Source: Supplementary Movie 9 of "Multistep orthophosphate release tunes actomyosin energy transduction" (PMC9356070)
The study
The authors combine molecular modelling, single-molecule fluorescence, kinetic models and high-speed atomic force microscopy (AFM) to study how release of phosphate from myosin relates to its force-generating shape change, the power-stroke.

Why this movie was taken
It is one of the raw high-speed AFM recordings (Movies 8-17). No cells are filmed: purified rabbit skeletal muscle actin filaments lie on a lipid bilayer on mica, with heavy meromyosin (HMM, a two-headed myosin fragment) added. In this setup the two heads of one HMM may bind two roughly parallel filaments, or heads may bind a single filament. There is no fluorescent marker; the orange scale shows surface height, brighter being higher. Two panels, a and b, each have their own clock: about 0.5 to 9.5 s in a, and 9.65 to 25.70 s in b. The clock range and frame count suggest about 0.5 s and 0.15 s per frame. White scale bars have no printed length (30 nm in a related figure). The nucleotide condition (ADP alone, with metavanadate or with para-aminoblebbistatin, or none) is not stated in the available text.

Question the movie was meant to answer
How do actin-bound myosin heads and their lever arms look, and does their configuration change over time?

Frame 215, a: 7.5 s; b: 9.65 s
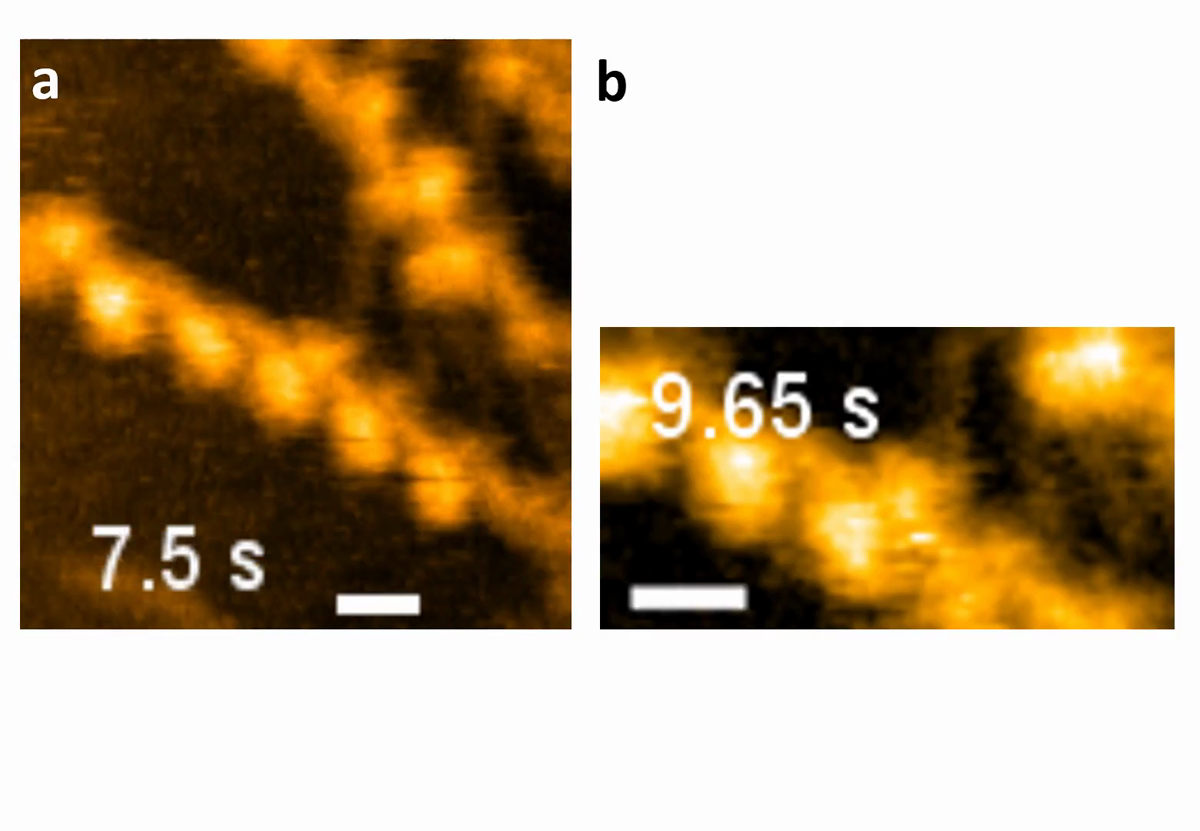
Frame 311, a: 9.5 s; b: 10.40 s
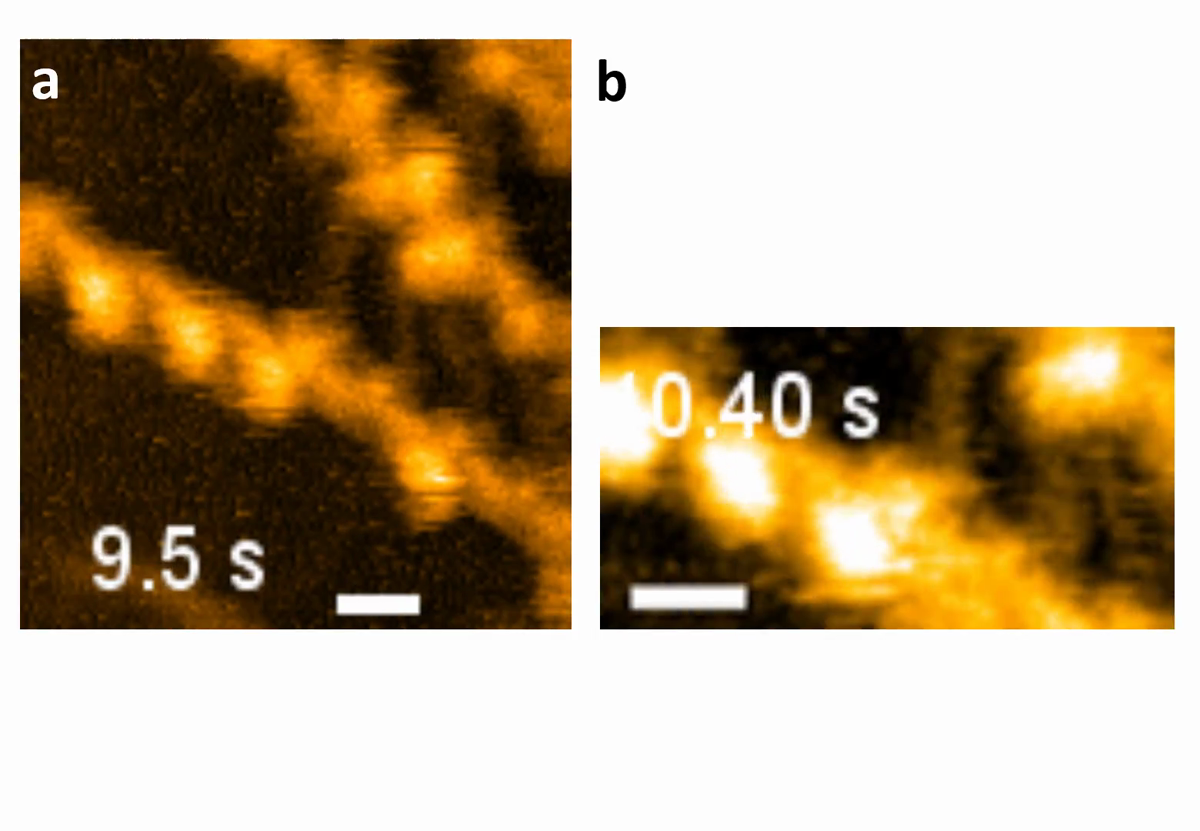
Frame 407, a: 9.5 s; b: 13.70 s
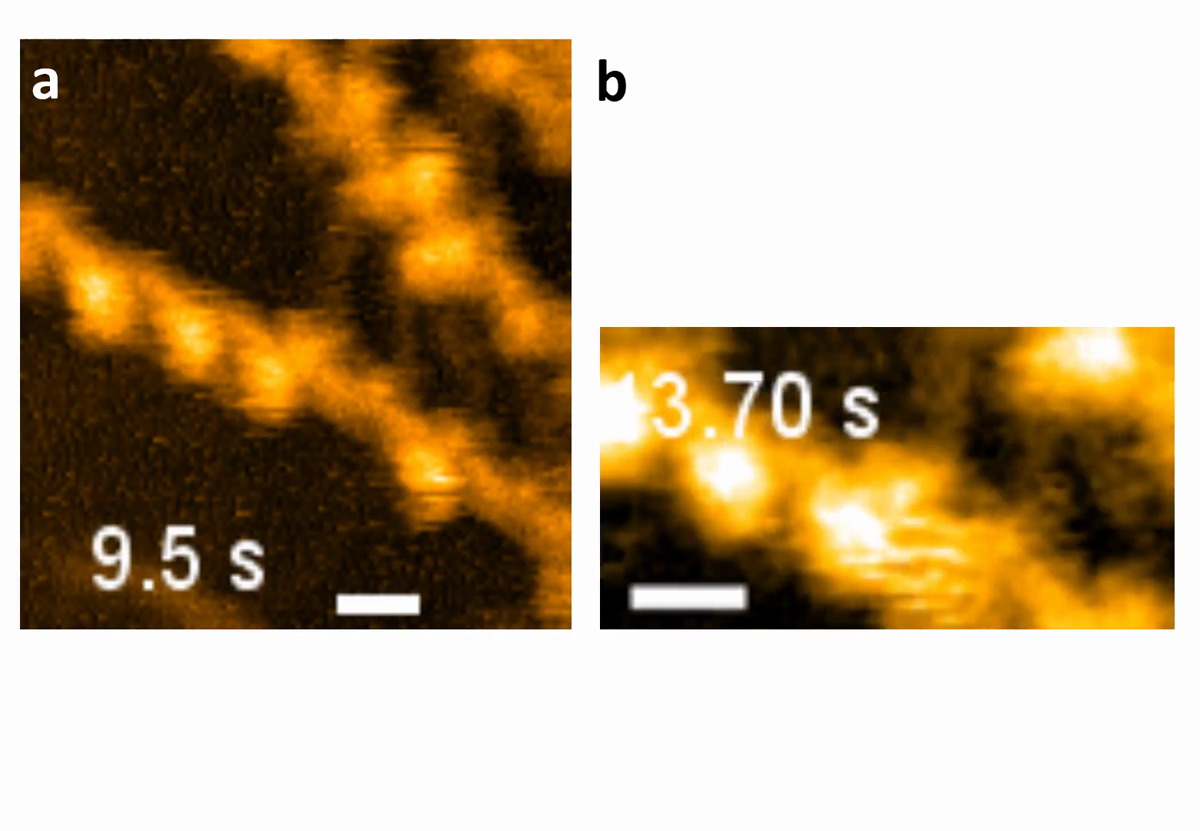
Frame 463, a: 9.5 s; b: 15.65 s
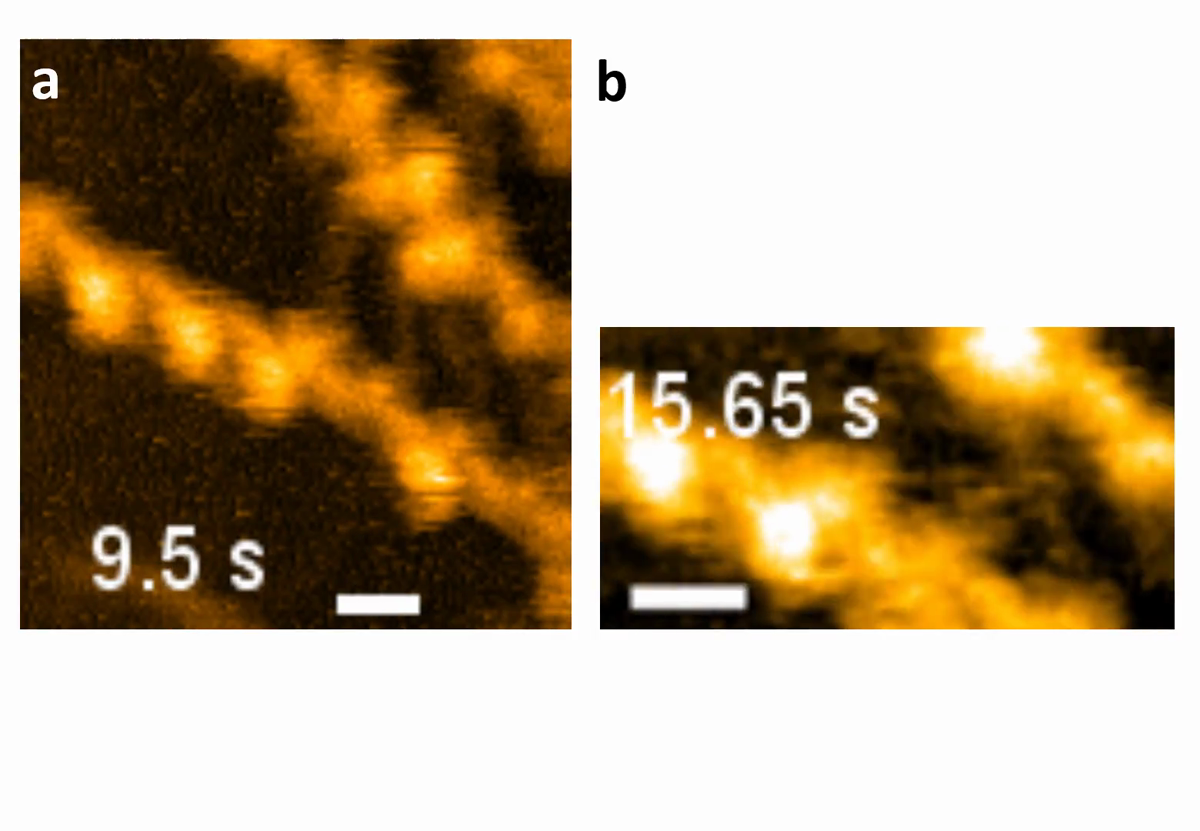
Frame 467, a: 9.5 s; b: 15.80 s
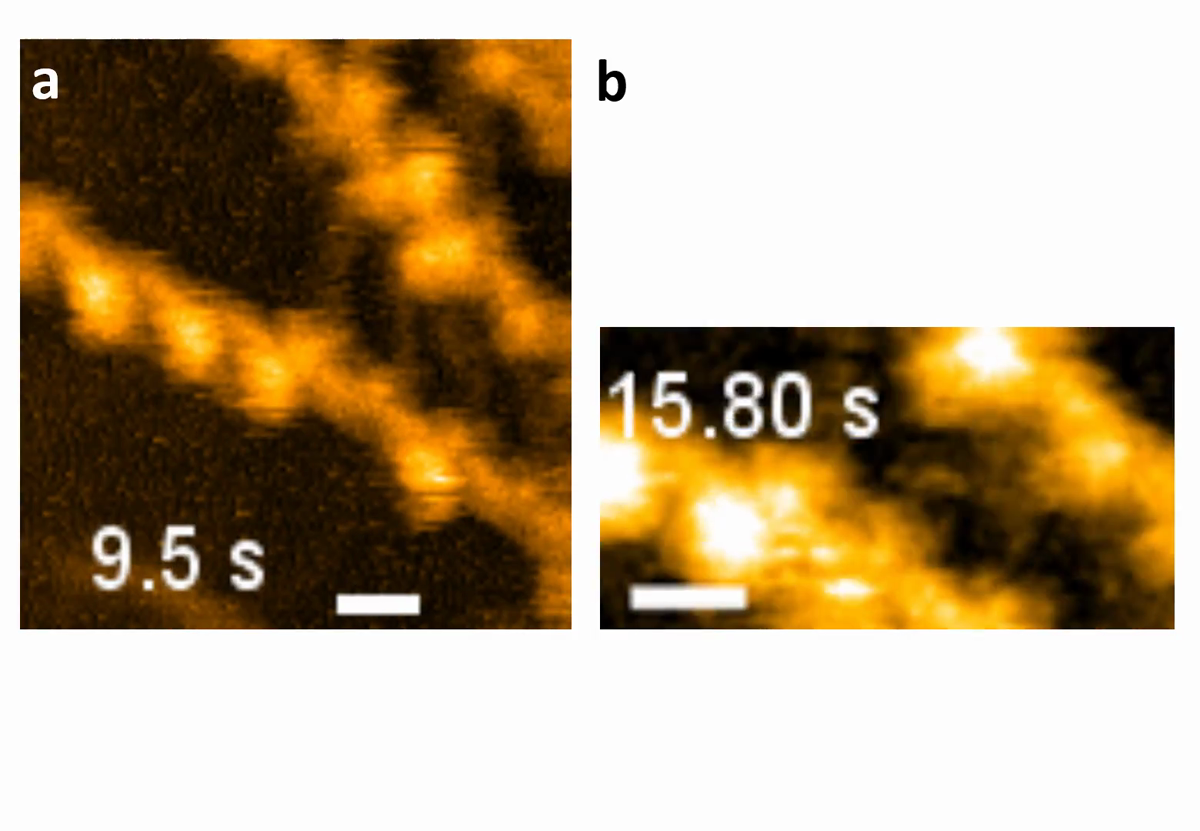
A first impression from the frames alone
Occupancy swaps between the same two neighbouring sites twice, in opposite directions. Seen: at 6.5 s a tall body stands about two repeats beyond the fourth site. At 7.0-7.5 s it is gone and a body stands one repeat nearer, at the fifth site. At 20.15-20.45 s the fifth-site body goes and a tall body appears about 30 nm farther along, near the original sixth position. Inference: each loss pairs with a gain one repeat away, and the second swap reverses the first. This suits one HMM held locally, by its tail, a partner head or the membrane, and hopping between two favourable helical faces. Directed stepping would not reverse. Streaks cross both events, so the tip could be carrying or removing molecules, and two independent exchanges are possible.

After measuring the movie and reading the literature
Myosin body shifts between two neighbouring actin sites
A myosin-sized body on an actin filament disappears from one site as one appears about 30 nm away, and later the reverse happens; this may be one molecule re-binding locally, but the microscope tip or chance exchange of molecules is not excluded.

What failed first: a shift test of whether losses at the three end sites pair with gains at neighbours gave no more pairs than chance (4 of 7, 4 of 11, 3 of 10 losses; p 0.10 to 0.56). Events are few, so this does not disprove hopping, but pairing alone cannot carry the claim. Molecule identity and tip force could not be tested.

What is seen: the lower filament carries myosin-sized bodies on one face, 32-35 nm apart, close to the actin half-repeat. In registered coordinates both reported swaps are real (2 of 2). S6 empties and S5 fills at 7.0-7.5 s; S5 empties and S6 fills at 20.30-20.45 s. The second landing place is the original S6 within a few nanometres, with no stage jump. A third change, S5 to S6, probably follows at 24.20-24.35 s. S5 was out of view from 9.65 to about 16 s.

Stage moves show that bottom rows are recorded first in panel b. If panel a is alike, the 7.0 s scan meets the lower S6 body, then streaks, an empty S6 and a filled S5, within roughly 60 ms. At 20.30 and 24.20 s the bottom of the S5 body is recorded, a streak follows, and the rest is missing. This close order suits one molecule, but also a tip that frees one molecule while another lands.

Against a single molecule: a second body arrives elsewhere in the 7.0 s scan, S4' is lost at 8.0 s without a neighbouring gain, and S5 and S6 are scored together in 1-6 of 61 late scans. Streaks accompany all three swaps, yet the most streaked scan, 21.20 s, has no clear swap.

Movies 8 and 11 repeat this same recording. Movie 12 panel b is independent: on a nearly bare filament one body is found at about 30, 60, 100, 30, 60 and 100 nm in turn, 5 of 5 moves paired, the last less certain. It is one filament, unlabelled.

The paper shows this recording in Supplementary Fig. 16e, but only between the swaps, and measures lever-arm angles. The authors told reviewers that heads on one filament may change position, or be replaced. Tip-induced loss is established for streptavidin-biotin.

Verdict: the occupancy swaps are real; local re-binding of one HMM is about an even bet, exchange close behind, and the tip probably takes part. It is mainly a caution for following one molecule from frame to frame. Lower tip force, reversed scanning and very low HMM density would decide.

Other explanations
(a) Two independent exchanges with molecules from solution or bilayer, about 40%. FOR: pairing no better than chance; unmatched arrival at 7.0 s and loss at 8.0 s; unbound HMM is rinsed but neighbours keep coming and going. AGAINST: S6-to-S5 order within one scan; Movie 12b.
(b) Tip as trigger of release (compatible with local re-binding or exchange), about 55%. FOR: 7.0 s scores 0.38 against at most 0.02 in the other 18 panel-a scans; 24.20 and 20.30 s rank 2nd and 3rd of 108 (random p about 0.017, n = 2). AGAINST: the most streaked scan, 21.20 s, has no clear swap, nor has 18.65 s; a mobile molecule itself makes streaks. Pure carrying along the slow scan, about 10%: swaps 2 and 3 run the other way.
(c) Drift, stage motion, mis-registration: <3% for swaps 1 and 2.
(d) Directed stepping: <3%; direction reverses, and 1 uM ADP with an ATP-removing system.

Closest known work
PMC9356070 (opened): same recordings; states both readings, relocation and replacement, as a complication. Differs: no distances, times, reversals or pairing.
PMC7496922 (opened at passages): HS-AFM scanning disrupts even monodentate streptavidin-biotin, more at high line rate. Same: tip-induced loss from a fixed site. Differs: not actomyosin, and no transfer to a neighbouring site in the passages read.
PMC4256461, PMC5071871 (search openings only): walking myosin V; cooperative HMM clusters. Neither was checked for hopping.
The group's earlier HS-AFM paper on HMM with ATP (ref. 50) was not found and not read; it may already describe this.
Left as new: measured positions and timing of 2 swaps (perhaps 3) and of one Movie 12 sequence.

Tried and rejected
Drift or stage motion. Top-to-bottom scan order, rejected by row shear. Movies 8 and 11 as repeats: same recording. Mutual exclusion of S5 and S6, claimed in my first draft: withdrawn, co-occupancy scored late. Pairing above chance: tested, not found. First Movie 12 kymograph spoiled by overlaid text, replaced by a check, whose shift limit is reached near 9.75-10.5 s and at the last scans; positions there are approximate and those to 12.45 s were checked against frames. The doubled body at 20.90 s is unexplained (stage moving).

